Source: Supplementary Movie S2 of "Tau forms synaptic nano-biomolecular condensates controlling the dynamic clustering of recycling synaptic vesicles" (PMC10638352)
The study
The authors use single-molecule super-resolution imaging in live cultured mouse hippocampal neurons to follow individual synaptic vesicles from different pools, and test what the protein Tau and protein phosphorylation do to their movement and organisation.

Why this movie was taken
It is a representative raw acquisition of the method (sptPALM) used for the total vesicle pool. Neurons express the vesicular glutamate transporter vGLUT1 fused to mEos2, a photoconvertible fluorophore. A weak 405 nm laser converts a few molecules at a time; a 561 nm laser excites and bleaches them. Bright signal is photoconverted vGLUT1-mEos2, used to report vesicles. One greyscale panel, oblique illumination, 37 °C; probably wild-type, untreated neurons, though not stated for this movie. The experiment acquires 16,000 images, one every 20 ms; this file has 200 frames with a printed clock from 0.0 to 39.8 s (about 0.2 s per frame), so it is probably a subsampled or averaged excerpt. Scale bar 2 µm.

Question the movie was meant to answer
Where does the vGLUT1-mEos2 signal appear, how long does it last, and does it move, and how, over this time?

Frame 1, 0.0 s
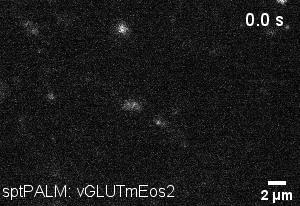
Glutamatergic hippocampal axons carry presynaptic boutons, each holding a cluster of roughly 40 nm synaptic vesicles. vGLUT1 sits in the vesicle membrane and loads glutamate using the proton electrochemical gradient set up by the V-ATPase (PMC8793065). In other work, synapsin-rich condensates loosely hold vesicles in these clusters (PMC10593750), while a mobile superpool is shared between boutons (PMC2908741); recycling vesicles do this in roughly 1 µm bouts of actin-dependent transport linked by free diffusion (PMC7578807). Because vGLUT1-mEos2 labels vesicles whatever their release history, it reports the total pool, though some copies may be on plasma membrane or in endosomes. Converting only a few molecules at a time lets the experiment ask how long each vesicle stays confined and when it moves.

At this moment only a sparse set of vGLUT1 molecules is lit: one bright compact focus, an elongated patch about 2 µm long with a smaller spot beside it, and several fainter spots. The larger signals are bouton-sized and broader than one in-focus molecule should appear, so they probably come from several converted molecules in vesicle clusters, or from blur by defocus or motion. The dark areas need not lack vesicles, since unconverted mEos2 is invisible here. The axons themselves are unlabelled, and one frame cannot reveal movement.

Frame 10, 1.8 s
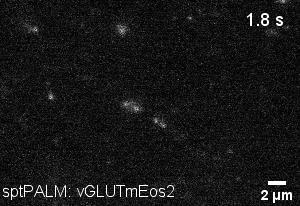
The vesicle clusters hold their positions over this interval, while the lit vGLUT1-mEos2 signal within them changes. The compact focus, the elongated patch and its neighbour, and the small focus to their left all stay put to within a fraction of a micrometre. Axonal vGLUT1 carriers in other cultured neurons travel at about 1.5 µm/s (PMC6861006), far enough to be obvious here, so these persistent signals are not in sustained transport. Retention in boutons probably explains this, but the frames cannot distinguish trapped vesicles from different molecules lighting up in turn at one site.

By 1.8 s the elongated patch and its neighbour each show two peaks. Vesicles may have shifted locally, but conversion, blinking and bleaching could produce the same change. From about 0.4 s a faint companion lights about 1.4 µm from the small left focus and flickers in place while that focus stays lit, so it marks a second site rather than a vesicle travelling from the first. The elongated patch and its neighbour could be boutons on one unlabelled axon.

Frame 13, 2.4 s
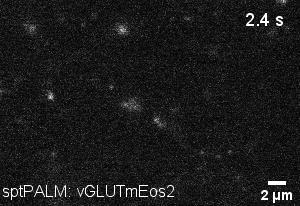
The boutons keep their vesicle clusters in place, and vGLUT1-mEos2 signal now recurs at dimmer sites too. Three faint spots, spaced roughly 1.5-2 µm apart to the lower right of the paired patches, reappear at nearly fixed positions from 2.0 to 2.4 s, although only one was clear at 1.8 s. They could be small vesicle groups along an axon, but that axon is unlabelled. Another spot, about 3 µm from the elongated patch, appears at 2.2 s and remains at the same place at 2.4 s. The path into it is not visible, so conversion of a stationary molecule explains it at least as well as a vesicle arriving.

Inside the elongated patch, the two peaks dissolve into a more even signal without the patch shifting; its neighbour keeps one peak while the other dims. Such rapid rearrangement probably reflects bleaching, blinking and new conversion, though small vesicle movements could contribute. The small left focus brightens in place, which need not mean more vesicles there.

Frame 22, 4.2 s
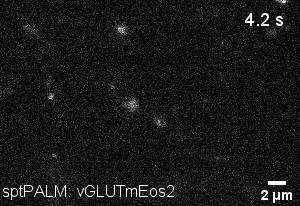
The boutons keep holding their vesicle clusters, and the lit vGLUT1-mEos2 is redistributed only within them. The elongated patch stays broad until about 3.6 s, then becomes rounder with a brighter centre by 4.0-4.2 s, while its neighbour settles into one main focus. Newly converted molecules near the centre, with those at the edges bleaching, would explain this without the whole cluster contracting; inward vesicle movement remains possible but cannot be traced.

Fainter sites also hold in place. The spot about 3 µm from the elongated patch keeps nearly the same brightness and position since its abrupt start at 2.2 s. One long-lived molecule, or a few copies on one immobile vesicle, would look like this; repeated fresh conversions at a site are not needed. It lies roughly in line with the paired patches, which fits one unlabelled axon. The companion of the small left focus also stays lit beside it, favouring a second fixed site over shuttling vesicles. Of the three faint spots, the middle one stays lit and fixed, while the one nearer the neighbour drifts about 0.5 µm along the presumed axon by 4.0 s before fading, a small movement or a change of molecule; the third fades in place.

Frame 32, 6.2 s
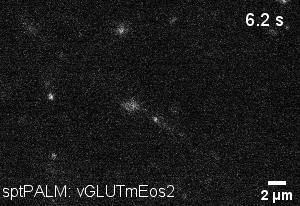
VGLUT1 is now visible along the unlabelled axon as well as in bouton-like clusters. From about 5.6 s, signal extends from the elongated patch's neighbour, away from that patch, and by 6.2 s it forms a thin line roughly 3-4 µm long. The line continues the row of earlier sites, strengthening the single-axon reading. One vesicle at typical axonal speed would move only about 0.3 µm between frames, so it could not draw this whole line in one. Several copies spread along the shaft are more likely, either in mobile vesicles or in the axonal plasma membrane; the frames do not separate spreading from new conversion along it. On the patch's other side, the in-line spot vanishes just after 5 s without moving off, consistent with bleaching, while another spot holds still from 4.8 s about 6 µm farther along, roughly on the same row.

The neighbour's bright focus now lies about 0.6 µm nearer the elongated patch, which could be local movement or a different lit molecule.

The other main clusters stay put. At 5.2 s, faint signal also bridges the small left focus and its companion while both remain lit, so the two sites probably share one process.

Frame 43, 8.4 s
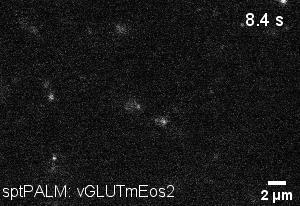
The bouton next to the elongated patch keeps its vesicle cluster while lit vGLUT1 shifts within it. Its focus is compact at 7.0-7.2 s, stretches along the presumed axon by 7.6 s, and is brightest at the end farther from the patch by 8.4 s, with a dim remnant behind. This net shift of about 0.8 µm reverses the earlier displacement. A vesicle could have made it, slowly for axonal transport, but sequential conversion and bleaching across a roughly micrometre-wide cluster fits the stretched intermediate at least as well.

The axonal line fades by about 7.0 s, returning only as faint traces near 8.0 s, so the shaft's lit vGLUT1 is transient: molecules bleached or dispersed. A weak spot about 7 µm from the bouton, on the line's extension, stays lit in place, supporting another retention site along one axon.

Real movement appears elsewhere. On two fainter processes well beyond the paired boutons, on the side away from the small left focus, a dim spot on each advances step by step: about 1 µm on the nearer between 7.6 and 8.4 s, roughly half that on the farther. That pace suits carried vesicles, though a surface copy diffusing in the membrane could also cover such short distances.

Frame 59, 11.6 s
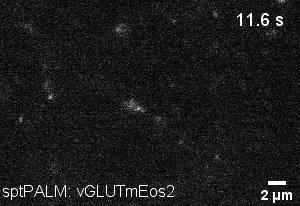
The presynaptic sites keep their positions while individual vGLUT1 molecules switch on and off within them. The bouton beside the elongated patch stays bright to 9.0 s, is dim and diffuse by 9.4 s, then shows a small focus at 10.6-11.0 s, about 0.4 µm nearer the patch. With no intermediate track, this fits different molecules lighting across one retained cluster better than a vesicle shuttling. Its dimming probably reflects bleaching rather than vesicle loss. The patch brightens and by 11.6 s points a narrow extension toward that bouton.

Along the two fainter processes, vGLUT1 carriers travel. On the nearer one a spot advances to about 9.4 s at roughly 1.4 µm/s, then comes back about 3 µm by 11.0 s; on the farther one another advances about 0.5-1 µm by 9.2 s, then nearly stops. This resembles the reported speed of axonal vGLUT1 carriers (PMC6861006) and the bidirectional, bout-and-pause traffic of vesicles between synapses (PMC7578807).

On the presumed axon, a spot lights at 11.0 s, shifts about 0.5 µm toward the bouton within 0.4 s and then stays, while the distal site is still fixed: mostly local holding. A focus below the small left pair fades in place by 10.6 s, and another, lower left of the pair, stays fixed from about 10 s.

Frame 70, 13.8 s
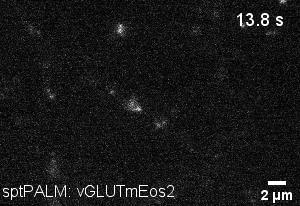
The presumed axon now shows vGLUT1 on the far side of the elongated patch, while its boutons still hold their vesicle clusters. Faint signal lies about 5-6 µm from the patch by 12.8-13.4 s, and a spot appears abruptly at 13.6 s about 2.5-3 µm from it. One vesicle would need more than 7 µm/s to link them, well above typical axonal speed, so separate molecules are likelier. The spot lies about 0.5 µm from the in-line spot of 2.2-5.0 s, probably another molecule at the same holding site.

A candidate moving vesicle appears near the elongated site in the upper left: a spot holds beside it at 12.2-12.6 s, then lies closer by 13.0 s and creeps on, about 0.8 µm in all by 13.8 s, as if joining that cluster. Separate molecules could also give these positions. On the nearer faint process a spot sets off again, about 1 µm between 13.4 and 13.8 s.

On the neighbouring bouton's side, vGLUT1 stays at the middle site until about 12.8 s, then disappears, probably by bleaching. The small left focus stays fixed until 12.4 s, drops in one step by 12.8 s, then shows two peaks about 0.8 µm apart, as expected if a bright molecule bleached and another lit at a retained vesicle group.

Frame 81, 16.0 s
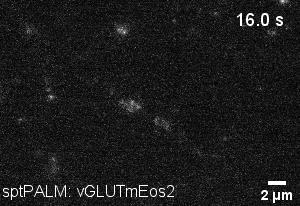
The boutons retain their vesicle clusters while a vGLUT1 carrier runs along one of the fainter processes. On the nearer of the two, a spot moves about 2.9 µm between 13.8 and 15.2 s, visible at intermediate positions, then halts. At roughly 2 µm/s this outpaces free diffusion of vesicle proteins in axonal membrane, about 1 µm in 2 s (PMC4598626), so active transport of a vesicle is the likelier reading. On the farther process another spot advances about 1 µm by 15.0 s and slows.

In the elongated patch, the bright end nearest its neighbour fades by 14.6 s. The patch is compact at 15.2 s but spans about 2.5 µm along the presumed axon by 15.6 s, when a new peak lights abruptly at its end toward the in-line site. Expansion this fast, with no shift of the whole patch, probably means newly converted molecules rather than the cluster spreading.

The neighbouring bouton goes from a compact focus at 14.2 s to a dim, broad signal by 14.6 s, and stays broad to 16.0 s, from several molecules or faster local motion. The in-line spot stays lit at one position throughout, which strengthens the case for a holding site. The small left focus keeps its two peaks about 0.8 µm apart, favouring two retained positions over exchange.

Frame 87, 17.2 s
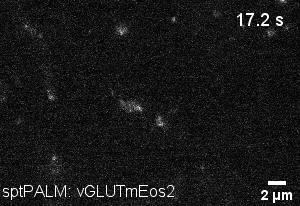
The presumed axon now reads as one process reaching the upper-left site, while the boutons keep their vesicle clusters. The diffuse site there becomes a narrow streak by 16.6 s and spans about 2 µm by 17.2 s. Its long axis points along the row of earlier spots toward the in-line site and the elongated patch, and the signal gathered so far fills most of that path, so all these sites are probably on one unlabelled axon. At 16.8-17.0 s faint signal also rises from the small left pair toward the streak, so a second process probably meets or crosses the axon there. Mobile vesicles or axonal-membrane vGLUT1 could produce the streaks, and no single vesicle can be followed along them.

In the bouton beside the elongated patch, the broad signal tightens by 16.6 s, stretches along the axon at 16.8 s and is compact again by 17.2 s. Such quick reversals favour changing sets of lit molecules over the whole cluster spreading and contracting. Beside the steady in-line spot, a second one about 0.5 µm away lights for only about half a second around 16.4 s, showing that several positions at this site can hold vGLUT1. The lower-left focus also brightens without moving.

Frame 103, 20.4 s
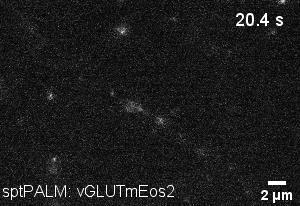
The presumed axon through the paired boutons again shows vGLUT1 along its shaft, while the boutons keep their vesicle clusters. Faint signal trails from the bouton beside the elongated patch, away from the patch, by 18.8-19.8 s. Weak spots then stand about 3 and 6 µm from it at 20.4 s. A vesicle leaving this bouton after 19.8 s would need nearly 10 µm/s to reach the farther one, so local conversion is likelier, on mobile vesicles, axonal membrane or small holding sites.

On the patch's other side, the in-line spot stays lit at one position through 20.4 s, fixed to within about 0.05 µm, so the vGLUT1 it reports is tethered rather than merely slowed.

The carriers on the two fainter processes now mostly pause, each wandering over about 1 µm, until the nearer one shifts about 1.5 µm between 19.4 and 20.0 s. Runs broken by pauses are how recycling vesicles move between boutons in other hippocampal neurons (PMC7578807).

The streak near the upper left fades: that signal is compact by 17.8-18.2 s, then faint, and the small left pair ends as one focus. No traceable departure accompanies either loss, so bleaching is probable.

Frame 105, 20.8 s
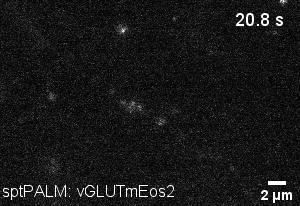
The vesicle clusters stay in place, and over this 0.4 s different vGLUT1 molecules light up within them. By 20.6 s the elongated patch gains signal at its end nearest the in-line site and breaks into several peaks spanning about 2.5 µm, a pattern that largely persists at 20.8 s. A vesicle arriving from the in-line site is an unlikely source, because that site stays faintly lit where it was, about 1.7 µm from the new peak, with no signal travelling between them. Conversion of molecules already in the cluster is more probable, though short movements inside the bouton could contribute.

The neighbouring bouton dims slightly without net displacement. Beyond it, the shaft signal about 6 µm away lingers as a faint smear at 20.6 s and is almost gone by 20.8 s. The lower-left site loses its sharp focus but keeps a diffuse glow. Bleaching or dark states would explain both losses, since no vesicle is seen to depart.

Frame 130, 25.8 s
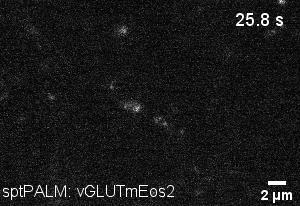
The presumed axon keeps its vesicle clusters in place while vGLUT1 lights up again along the shaft between and beyond them. The elongated patch nearly bridges to its neighbouring bouton at 21.6 s. That bouton then dims and broadens, trails signal outward by 25.0 s, and shows two close peaks at 25.8 s plus a separate spot about 2 µm beyond. That spot has flickered at the same position since about 22 s, so it is another holding site and not a vesicle just leaving. Mobile vesicles or axonal-membrane vGLUT1 could supply the trail.

Farther out, a spot about 4.5 µm from the bouton holds position from 21.6 to 22.4 s. At 23.2 s the distal site, nearly 3 µm beyond it, relights where it was lit until about 14 s. A single vesicle would need almost 4 µm/s to link them, so separate molecules are likelier.

The in-line spot disappears in one step near 21.7 s and another lights at 23.6 s about half a micrometre away, again favouring local retention. On the faint processes the carriers stay mobile: the farther one advances about 1.3 µm by 23.2 s, and the nearer drifts back about 1.5 µm between 23.6 and 25.0 s. The lower-left glow fades without a visible departure.

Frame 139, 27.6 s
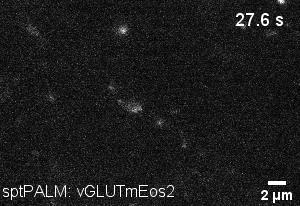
The vesicle clusters remain in their boutons, while two separate vGLUT1 signals on the presumed axon mimic a vesicle leaving. Beyond the bouton beside the elongated patch, the spot lit at 25.8 s keeps its place and is seen there again at 26.6 and 27.2-27.6 s. A second spot lights at 26.0 s about 1.8 µm farther out; the first would have needed about 9 µm/s to become it, and at 26.6 and 27.4 s both are lit. The outer spot is itself slightly mobile: it lies about 0.6 µm nearer the bouton at 26.4-26.6 s and is back by 27.0 s, so it could be a loosely held vesicle, or neighbouring molecules alternating.

At the elongated patch, a small peak stands out by 26.8 s on the side facing the in-line site, about 1.7 µm from it, much as at 20.6 s. The in-line spot stays lit, so this is more likely a recurring local position than an arrival.

The upper-left streak returns by 27.0 s, about 2 µm long and again aligned with the axon through the in-line site, which supports its place on that axon. On the nearer faint process the carrier only wanders, over about 1 µm.

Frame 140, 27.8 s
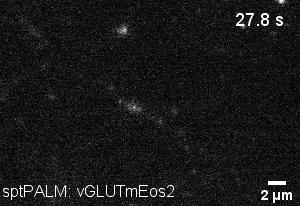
The boutons keep their vesicle clusters over this 0.2 s, while the mobile outer spot on the presumed axon dims and shifts slightly. It now lies about 0.3 µm farther from the bouton. That is only about 1.5 µm/s, possible for axonal transport, but within the back-and-forth range it has already covered, so local movement or blinking is at least as likely as a new run. The fixed spot nearer the bouton is still weakly lit. Another weak spot stands about 1.7 µm farther out, close to where faint signal already lay at 27.6 s. Reaching it from the outer spot would take about 8 µm/s, so it is a separate molecule.

In the elongated patch, vGLUT1 brightness shifts from the end facing the neighbouring bouton to the centre, and that bouton dims in place with faint signal on its patch-facing side. The patch's small outer peak stays fixed while the in-line spot weakens, again favouring retention over exchange. The upper-left streak fades without a visible departure.

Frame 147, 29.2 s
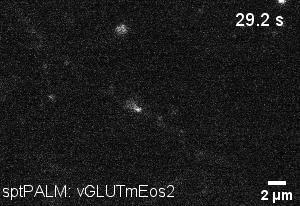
The boutons keep their vesicle clusters while different vGLUT1 molecules light within them. The elongated patch brightens at the end facing its neighbour by 28.2 s. Its small outer peak stays fixed to 28.4 s and is gone by 28.8 s, leaving a shorter patch. Since the in-line site remains within about 0.2 µm throughout, bleaching explains the lost peak better than transfer between them.

Along the presumed axon, a faint line links the neighbouring bouton to the outer spot about 4 µm away at 28.2 s. That spot lies about 0.5 µm nearer the bouton at 28.4 s and is back by 28.6 s, so it jitters about one place rather than stepping away.

Near the upper left, a spot leaves the edge of the cluster there and lies about 1 µm farther along the axon by 29.0 s, about 0.7 µm/s: a candidate moving vesicle, though the cluster's other lit molecules make it uncertain. Farther along, a spot that appears near 28.2-28.4 s moves about 0.6 µm back toward that cluster by 28.8 s, then stays; it lies on the same axon, between the upper-left and in-line sites. On the second process, the small left focus relights in place and a weak spot above it persists.

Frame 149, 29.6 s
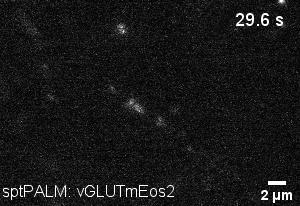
The boutons keep their vesicle clusters in place over this 0.4 s, while lit vGLUT1 shifts among sites already seen on the presumed axon. In the elongated patch, the bright end facing its neighbour dims and the far half brightens, leaving two peaks about 1 µm apart. The neighbouring bouton and the in-line site both brighten where they were, probably because new molecules have converted in retained vesicle groups.

Farther out, a spot lights by 29.6 s about 4.5 µm from that bouton, the same distance as the site seen around 21.6-22.4 s. The nearer shaft spot was still in place at 29.4 s, and a vesicle from there would need about 10 µm/s, so conversion at a recurring site is likelier than transport.

At the far end of the same axon, the upper-left streak relights over roughly 2 µm, and the spot between it and the in-line site fades in place, consistent with bleaching. On the second process, the weak spot above the small left focus persists.

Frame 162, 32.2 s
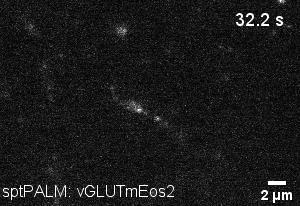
The presumed axon now shows vGLUT1 along much of its shaft, and its boutons still keep their vesicle clusters. By 32.2 s faint signal runs from the in-line site into the elongated patch, nearly bridges to the neighbouring bouton and trails about 3 µm beyond, the best single-frame support so far for one axon joining these sites. Several mobile vesicles or axonal-membrane vGLUT1 could supply it; no single vesicle traces the line. The neighbouring bouton's diffuse signal sharpens by 31.8 s about 0.4 µm nearer the patch, through new conversion or local movement. The spot 4.5 µm out moves back and forth over nearly 1 µm until 31.2 s, then is lost, which suggests a loosely held vesicle that bleached, or neighbouring molecules alternating.

On the nearer faint process, the carrier advances about 1.5 µm between 29.8 and 31.4 s, roughly 1 µm/s, with intermediate positions visible.

On the second process, a streak of about 3.5 µm links the small left focus to the spot above it from 30.8 s, strengthening that reading.

Away from these, a spot holds at 30.4-31.2 s and relights there by 32.2 s. Another about 1.2 µm away is lit beside it at 31.0-31.2 s and wanders over half a micrometre, so these are separate molecules.

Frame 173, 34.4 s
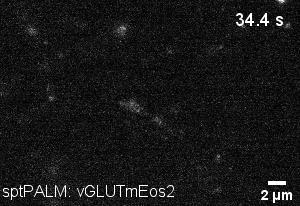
The boutons still hold their vesicle clusters, but the presumed axon loses most of its lit shaft vGLUT1. At 32.6 s two small peaks link the in-line site to the elongated patch. They blur by 33.0 s, when the long-lit in-line spot goes out, and are almost gone by 34.4 s, without either peak being seen to enter the patch, so bleaching or dispersal is more likely than transport into it. The patch loses its sharp peak facing the neighbouring bouton by 32.6 s, then stays diffuse in place. That bouton broadens, shows two peaks about 1 µm apart at 33.0 s, then dims, consistent with different molecules lighting across a retained cluster. The distal site, nearly 8 µm beyond it, stays within a fraction of a micrometre and brightens by 34.4 s.

Toward the upper left, a spot holds steady on the presumed axon, and at 34.4 s another lights between it and the upper-left cluster, filling in the route between that cluster and the in-line site.

On the second process, the streak resolves into the small left pair and the spot above it, all at their earlier positions, so the intervening shaft molecules bleached or dispersed while the retained ones stayed lit.

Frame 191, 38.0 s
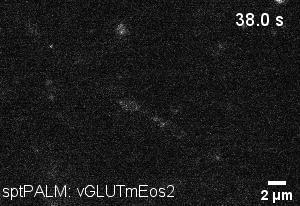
The paired boutons still hold their vesicle clusters, with no sustained transport visible along their axon, while different vGLUT1 molecules light within them. The elongated patch is brightest centrally until 35.6 s, peaks at the end away from its neighbour by 37.4 s, and is diffuse at 38.0 s. The neighbour brightens in place at 36.2 s, then splits into two peaks about 1 µm apart, consistent with conversion and bleaching across one cluster. Signal stays about 2.5-3 µm beyond it, and the distal site stays within about 0.3 µm, supporting local holding sites.

Toward the upper left, the steady spot on the same axon goes out near 35.2 s without moving. A spot at 36.2 s recurs at a site farther along this axon; one at 37.4 s, 1.5 µm away and off it, is probably a separate molecule, since nothing links them at 36.8 s. At 38.0 s a bright spot lights abruptly close to the upper-left cluster, more likely conversion than an arrival.

On the second process, the spot above the small left pair fades by about 37 s, while the focus relights in place. A 1.5 µm streak at 35.0-35.6 s between the upper-left site and compact focus marks another axonal segment. On the farther faint process the carrier now moves less than about 1 µm.

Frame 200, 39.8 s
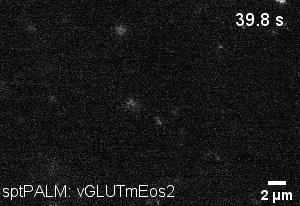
The boutons end the recording still holding their vesicle clusters, and over this interval lit vGLUT1 again changes mainly within them. The elongated patch goes from about 2 µm long to a shorter, more central signal by 39.6-39.8 s. Its neighbour tightens, broadens, stretches and tightens again, ending between its earlier two peaks. Such reversals fit conversion and bleaching in retained clusters, although local vesicle movement remains possible. The compact focus brightens at 39.2 s and dims in place.

The distal site stays lit almost in place, joined by a weak second spot about 1 µm away. On the second process, the small left focus and its companion are bridged at 38.4 s, but only the focus remains, weakly, by 39.8 s; neither change shows a traceable departure.

Over 40 s, the boutons and most isolated spots therefore stayed fixed, which supports mainly local retention. A sparser population moved: on two fainter processes single spots ran a few micrometres at about 1-2 µm/s, reversed and paused, as mobile vesicles between boutons would. None of them could be followed into or out of the paired boutons, so exchange at those sites remains untested here.

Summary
Glutamatergic boutons hold clusters of synaptic vesicles, which vGLUT1 fills with glutamate. In other work, synapsin-rich condensates loosely retain most of these vesicles (PMC10593750), while a mobile superpool passes between boutons (PMC2908741). The 405 nm light converts only a few vGLUT1-mEos2 molecules at a time, so each frame samples part of the total pool. From 0.0 to 39.8 s the compact focus, the elongated patch and its neighbouring bouton stayed at their sites, while peaks inside them changed within fractions of a second to seconds (8.4, 20.4, 29.2 s). Conversion, blinking and bleaching probably explain most of this, though local vesicle movement may contribute. Dimmer spots lit and went out in place. Taken together, the signals outline one axon about 30 µm long, from the upper-left site through the in-line site and the paired boutons to the distal site; the small left pair lies on a second process. Shaft signal came and went (5.6-6.2, about 20, 25, 28 and 32 s). On two fainter processes, single spots travelled: one advanced at about 1.4 µm/s to 9.4 s, returned, then ran 4 µm between 13.0 and 15.2 s before pausing.

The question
Largely answered. vGLUT1-mEos2 appears mainly in bouton-sized sites, with sparser signal along axon shafts. The main sites last the full 40 s (0.0, 20.4, 39.8 s). Isolated spots last from under 1 s to about 13 s; at the in-line site, plateaus of about 3, 8 and 9 s began and ended abruptly, as one lit molecule or a few copies on one vesicle would. With frames about 0.2 s apart, fast blinking is unseen, so these are not strict molecular lifetimes. Most signal does not move: in-line spots stayed within about 0.05 µm for 8-9 s. A minority moves back and forth along axons at about 1-2 µm/s with pauses, close to the 1.5 µm/s reported for axonal vGLUT1 carriers (PMC6861006). The apparent outward stepping at 25.8-27.0 s was two separate spots. No vesicle was followed into or out of the paired boutons. Confined, diffusive and directed motion need the full 20 ms tracks.

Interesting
1. Retention sites recur about 2-4 µm apart along the one axon. The weaker ones could be small or immature boutons, or vesicle groups held between synapses. The spacing is fairly certain, their identity uncertain. Bassoon and postsynaptic labels with an axon fill would test this.

2. Lit peaks about 1 µm apart alternate within single bouton-sized sites (the neighbour at 33.0 and after 36.2 s). These could be vesicle subclusters, adjacent small boutons, or chance sampling of one cluster. Confidence is low. Localisation density maps from all 16,000 images, followed by electron microscopy of the same boutons, would distinguish them.

3. The travelling spots reverse and pause (9.4, 15.2-19.6 s). Their longest runs outpace free diffusion of vesicle proteins in axonal membrane, about 1 µm in 2 s (PMC4598626), so carried vesicles are likelier than surface copies; slower wandering and the transient shaft lines could be either. The movement is fairly certain, though identity across dark gaps is not. Blocking actin polymerisation, which drives recycling-vesicle traffic in other work (PMC7578807), against microtubule disruption would identify the machinery, and surface-quenchable vGLUT1-pHluorin would reveal membrane copies.

